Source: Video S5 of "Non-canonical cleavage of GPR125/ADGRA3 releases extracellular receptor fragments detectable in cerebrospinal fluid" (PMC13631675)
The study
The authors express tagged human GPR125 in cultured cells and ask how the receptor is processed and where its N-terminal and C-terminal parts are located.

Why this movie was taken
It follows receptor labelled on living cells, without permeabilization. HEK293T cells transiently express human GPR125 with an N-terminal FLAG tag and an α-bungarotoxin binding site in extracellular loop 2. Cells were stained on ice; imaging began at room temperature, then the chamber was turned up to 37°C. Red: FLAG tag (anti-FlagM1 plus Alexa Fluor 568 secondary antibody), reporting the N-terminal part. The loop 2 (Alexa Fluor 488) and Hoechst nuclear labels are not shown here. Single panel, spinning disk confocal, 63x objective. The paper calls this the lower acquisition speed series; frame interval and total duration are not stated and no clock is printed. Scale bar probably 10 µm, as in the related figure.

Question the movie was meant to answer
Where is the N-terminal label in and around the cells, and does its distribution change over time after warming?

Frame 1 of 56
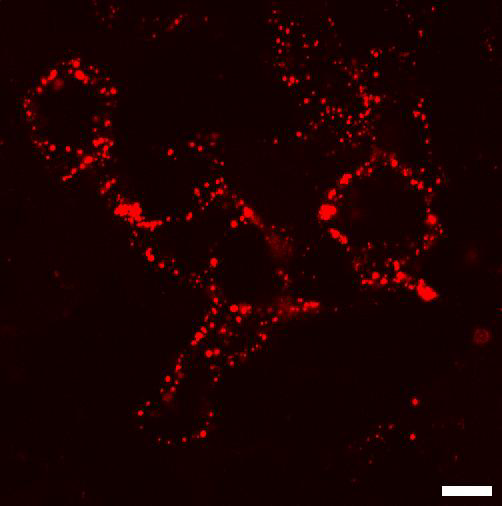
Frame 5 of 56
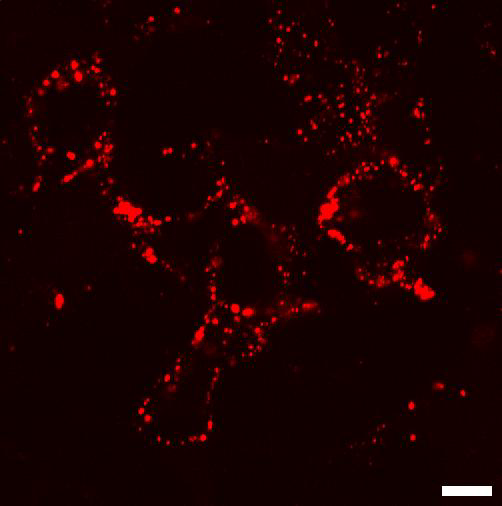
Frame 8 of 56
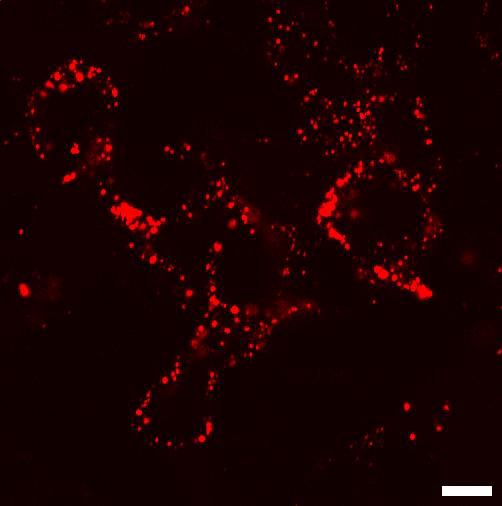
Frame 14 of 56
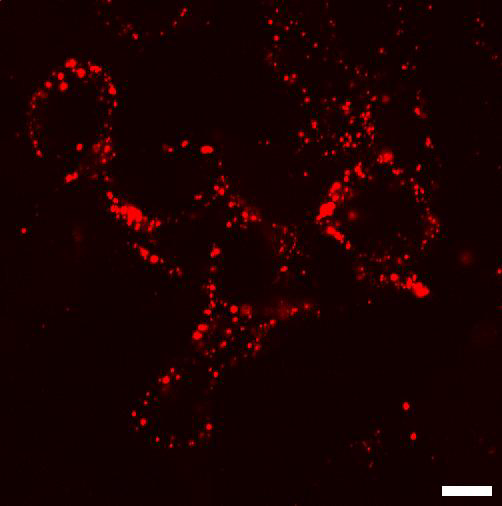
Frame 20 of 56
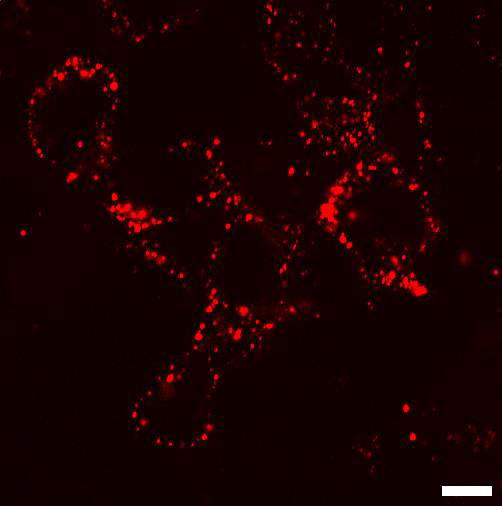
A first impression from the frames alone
N-terminal label fades more from margins without a labelled neighbour than from cell-cell contacts. Seen: the left cell's far side is nearly bare by frames 53-56, while its side toward the next labelled cell keeps a string of puncta. The lower cell's free rounded end fades from about frame 43, while its neck near the central cell keeps bright spots. The rounded cell's tip cluster and outer margin fade, while its cluster facing the central and upper cells stays dense to the end. Known: many adhesion GPCRs take part in cell-cell or cell-matrix contact. Inference: receptor may be retained where a neighbour also displays it, or free membrane may take it up or release it faster. Two facts weaken the pattern. The left-contact mass also lost label, and a few spots persist on the central cell's lower left margin. Unlabelled cells may also touch the 'free' sides.

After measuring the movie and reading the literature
Receptor label fading does not follow labelled neighbours
Some cell edges in this movie lose their receptor label faster than others, but with outlines traced from the companion movies, three of four contacts between labelled cells faded within the range of the other edges, and a second field showed no advantage for such contacts.

The first reader saw receptor label fade more from free cell sides than from sides touching a labelled neighbour, and suggested that a neighbour displaying the receptor retains it. The red movie alone cannot show who touches whom. Companion movies of the same field can: mmc6 outlines cells by loop 2 and mmc8 adds nuclei.

Limits first. There is no z-stack, no mixed-culture design and no unsaturated bleaching reference, so cause cannot be tested here.

The key example changes meaning once outlines are visible. The left cell does keep more label on its right side (0.75) than on its outer side (0.41), but the right side faces a cell with no FLAG on its far outline. The string of puncta below appears to be the next cell's own outer edge (my reading). The left cell also looks mitotic (inference).

I compared 19 traced margins, late against early. Three of four contacts between labelled cells kept 0.43, 0.54 and 0.61 of their FLAG, inside the 0.30-0.85 range of the 14 margins without a labelled neighbour. The lower cell's neck (0.35) faded as much as its free end (0.41). The fourth contact, the rounded cell's upper-left cluster, kept everything (1.10), and its loop-2 label too (0.92). With that contact included, labelled contacts retain 1.20 times as much as other margins; without it, 1.00 times, under waypoint jitter. Two results lean the other way: this cluster is stable in every time window, and the median of short pieces without it is 0.61 against 0.42, with broad overlap.

FLAG and loop-2 retention vary together (Spearman 0.70-0.73), pointing to something shared: amount of membrane, uptake, focus or bleaching.

The second field gives no support. Its three labelled contacts kept 0.36-0.93, with no advantage over five other margins (ratio 0.74, range 0.65-0.83 under jitter). I do not claim a reversal: one open margin's high value comes from a saturated tip, and falls to 0.55 without it.

The paper reports internalization and says the two receptor parts separate with and without cell contact, but does not compare margins. Its Figure 2 image and Table S4 could not be opened; Figures S1, S3 and S4 do not address contacts. The nearest other paper opened, PMC12059339, cites constitutive internalization and Dlg1-dependent basolateral placement.

Conclusion: uneven fading is seen; the neighbour rule is not supported in either of two fields. Retention at single contacts such as the cluster remains possible but unexplained.

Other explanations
1. Labelled neighbour holds the receptor in trans. For: F-U 1.10 (1 of 4 contacts); piece medians 0.61 versus 0.42. Against: A-B, B-C, C-D; left cell's kept side faces an unlabelled cell; no advantage in field 2. As a general rule about 6%.
2. Margins leaving the focal plane or moving. For: loop 2 falls at the same places; outlines move by several px. Against: nuclei stay sharp. Untestable without z-stacks; about 40% as a contributor.
3. Contact with any cell holds label. For: left cell's right side 0.75. Against: F right margin 0.33 and lower cell bottom 0.41 also abut unlabelled nuclei. About 8%.
4. Mitosis of the left cell: condensed-looking chromatin at frames 20-56; may explain that cell only. Inferred.
5. Photobleaching: can lower all margins, does not by itself create side-to-side differences. Untested.

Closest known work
Nearest opened: PMC13631675 (source, passages opened): same cells, uptake and separation regardless of contact; differs in having no margin analysis. PMC12059339 (passages opened): cites constitutive clathrin-mediated internalization of ADGRA3, DVL recruitment to membrane subdomains and Dlg1-dependent basolateral localization; no contact-dependent N-terminal retention. Not opened, abstract openings only: PMC5980956, CD97 in adherens junctions through its 7TM/intracellular part; PMC12300799, latrophilin fragments as independent surface proteins. Left as new: nothing positive, only a mostly negative margin comparison in two fields.

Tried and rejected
Band widths and a temporal median gave the same picture; pieces and permutation gave no reliable class difference; waypoint jitter and three alternative window pairs did not change it. FLAG/loop-2 retention was 0.76-1.19 at labelled contacts and 0.69-1.56 elsewhere, so no N-terminal-specific contact effect. Left-cell sectors, late versus early: right 11.3/14.4, left 5.7/15.9, top 17.0/35.0, bottom 9.0/26.6. My first reading that field 2 reverses the rule was narrowed after the tip-free test gave 0.55. Debris as bleaching control rejected because saturated.

